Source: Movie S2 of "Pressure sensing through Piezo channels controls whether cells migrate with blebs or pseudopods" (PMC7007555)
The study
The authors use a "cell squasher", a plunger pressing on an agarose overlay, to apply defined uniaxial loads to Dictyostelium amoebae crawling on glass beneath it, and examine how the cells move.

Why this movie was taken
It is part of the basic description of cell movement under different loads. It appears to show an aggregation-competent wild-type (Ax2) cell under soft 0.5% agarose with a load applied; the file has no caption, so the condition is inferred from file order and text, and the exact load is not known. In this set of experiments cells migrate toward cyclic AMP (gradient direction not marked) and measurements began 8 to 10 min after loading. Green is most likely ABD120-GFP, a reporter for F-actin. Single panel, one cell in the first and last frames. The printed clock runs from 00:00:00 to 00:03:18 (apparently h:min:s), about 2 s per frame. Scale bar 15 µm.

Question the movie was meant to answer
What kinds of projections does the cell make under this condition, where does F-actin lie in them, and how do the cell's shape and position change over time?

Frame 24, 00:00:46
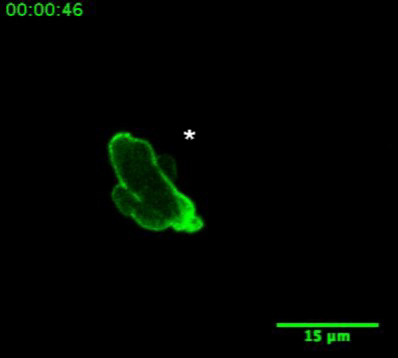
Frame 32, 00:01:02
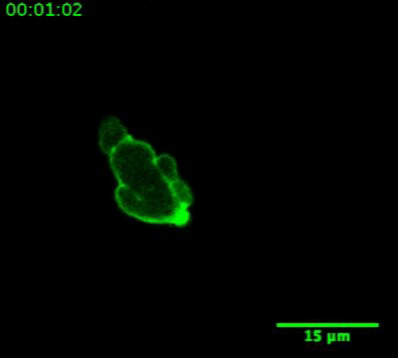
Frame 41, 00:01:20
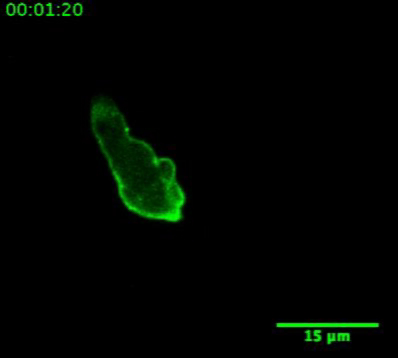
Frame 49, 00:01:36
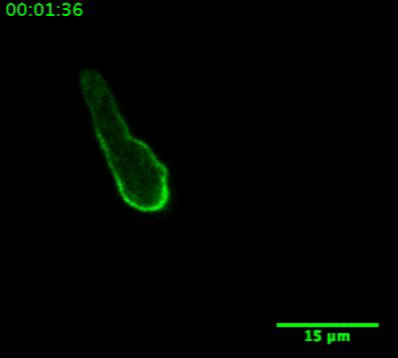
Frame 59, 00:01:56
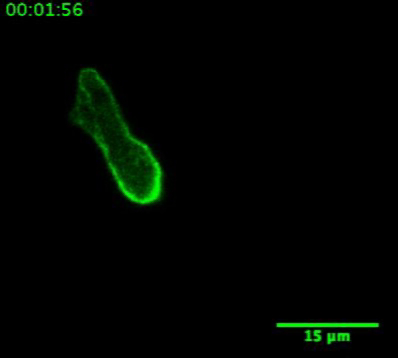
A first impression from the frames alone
Blebbing falls silent across the whole cell for about 50 s while one slow front extends. Frames show new blebs every roughly 6-14 s from 0:04 to 0:56, then no clear new bleb until about 1:50. In that gap the cell makes its longest tip advance and its dense rear F-actin cap shrinks to a crescent. Load is presumably unchanged, so this looks like an internal switch of mode rather than a direct response to squeezing. Possible causes (inference): the open front vents pressure, rear contraction relaxes, or a front signal suppresses blebbing elsewhere. Because the study links load to blebbing, a spontaneous pause within one cell would matter for scoring bleb frequency.

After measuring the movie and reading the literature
Squeezed cell's blisters move from sides to front
One squeezed amoeba made no pressure blisters on its sides for about a minute while its front grew, but that front itself began as a blister, so blistering was not switched off across the whole cell.

A Dictyostelium cell under load can push out blebs (pressure blisters that leave the old actin cortex behind as a scar) or pseudopods (actin-filled from the start). The first reader proposed that this cell stopped blebbing everywhere for about 50 s while one slow front grew.

First, what cannot be tested here: the cause. There is one cell, and no myosin, signalling, load or 3D record. The repeat test came out against the idea: 0 of 4 other movies show it clearly. sm03 has a shorter gap of about 30 s, and sm09 never goes more than 6 frames without an outline advance.

The gap is real on the flanks and rear: blebs at about 6, 18, 28, 36, 45 and 50 s, then none off the front until 110 s. The authors' asterisks leave the same hole. Meanwhile the tip advances 11.2 um.

It is not a whole-cell silence. The front begins at 56 s as a rounded, actin-poor bulge ahead of a scar; front-edge actin falls from 1.46 to 0.56 of body cortex in two frames. It fills with actin, then from about 82 s a dim tip moves ahead of an actin arc. Whether that second step is a bleb is inference. Tip speed is stepped: 0.33, 0.15, 0.27 um/s.

The rear-cap argument fails: rear share of signal rises, and whole-cell brightness jumps at frames 44-47 and 53-54.

Timing does not demand a switch. A 54 s longest gap among 12 events has p = 0.21; one added front bleb removes it. Against my reading, 0 of 8 flank/rear blebs fell during tip advances (p = 0.06-0.12), the early rate alone gives p = 0.001, and flank blebs return about 8 s after the tip stalls.

A post hoc comparison describes the movie better: up to 56 s, 6 of 7 blebs lie behind 0.65 of cell length; after 100 s, 0 of 5 do, or 1 of 6 with a doubtful rear knob. Bleb sites shift forward and stay there. Absolute times are uncertain because caption and clock disagree.

The source paper reports mixed movement with most blebs at the leading edge and plots pooled frequencies, not within-cell timing. Alternating bleb-rich and actin-protrusion phases are known in zebrafish. I judge this an ordinary mixed-mode cell; suppression by the front is possible but unproven.

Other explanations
1. A dominant front suppresses or drains flank blebs. For: 0 of 8 flank/rear blebs during advances; blebs resume about 8 s after the stall. Against: n = 1; p = 0.06-0.12 in windows chosen afterwards; blebs behind 0.65 do not return after the stall (0 of 5, or 1 of 6 with the knob); 0 of 4 other movies repeat it. Untested: pressure, myosin, Ras/PIP3. About 0.18.
2. Rear contraction relaxes. For: rear mean falls about 20%. Against: rear share rises, brightness steps, reporter is not myosin, rear keeps advancing. About 0.04.
3. Blebs missed out of focus. For: brightness steps at frames 44-54; single plane. Against: flanks smooth at frames 30-43, before any step; area continuous. About 0.04.
4. Load fluctuation. No load trace for this movie; steady after the ramp in the typical run of Fig. 2B. About 0.02.

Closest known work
Nearest: PMC5010735 (opened), zebrafish mesendoderm: cells alternate runs with directed actin-rich protrusions and tumbles with enhanced blebbing, about 1.8 times faster in runs. Same: less side blebbing during directed advance. Differs: organism, in vivo, minutes-long phases, many cells. Left as new: only a one-cell example in loaded Dictyostelium, where the advancing front itself starts as a bleb.
PMC7007555 (source, opened): mixed movement stated, within-cell timing not analysed.
PMC5051935 (opened): confined Dictyostelium use a mixture of blebs and pseudopods; percentages, not timing.
PMC9337749 (review, opened): Dictyostelium forms both projection types and conditions shift the mode; blebs form readily at protrusion flanks.
PMC5800805, PMC7725310, PMC5532237: abstract openings only. PMC3998804, an id recalled for the 2014 Dictyostelium bleb paper, was not in the collection.

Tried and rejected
Whole-cell silence: rejected (front bleb at frames 29-30, bleb-like tip at 41-47). Rear-cap loss as cause: rejected. Interval clustering: not significant (CV 0.90, p = 0.42; longest gap p = 0.21). Flank blebs avoiding tip advance: not significant (p = 0.06-0.12). Duplicate frames: none. Fig. 1C 400 Pa panel as the same cell: not established. The area detector is insensitive to small blebs in sm04, so author marks were used there; in sm09 it counts outline advances, not verified single blebs. Could not be run: multi-cell test, myosin or PIP3 imaging, load trace, 3D focus check.

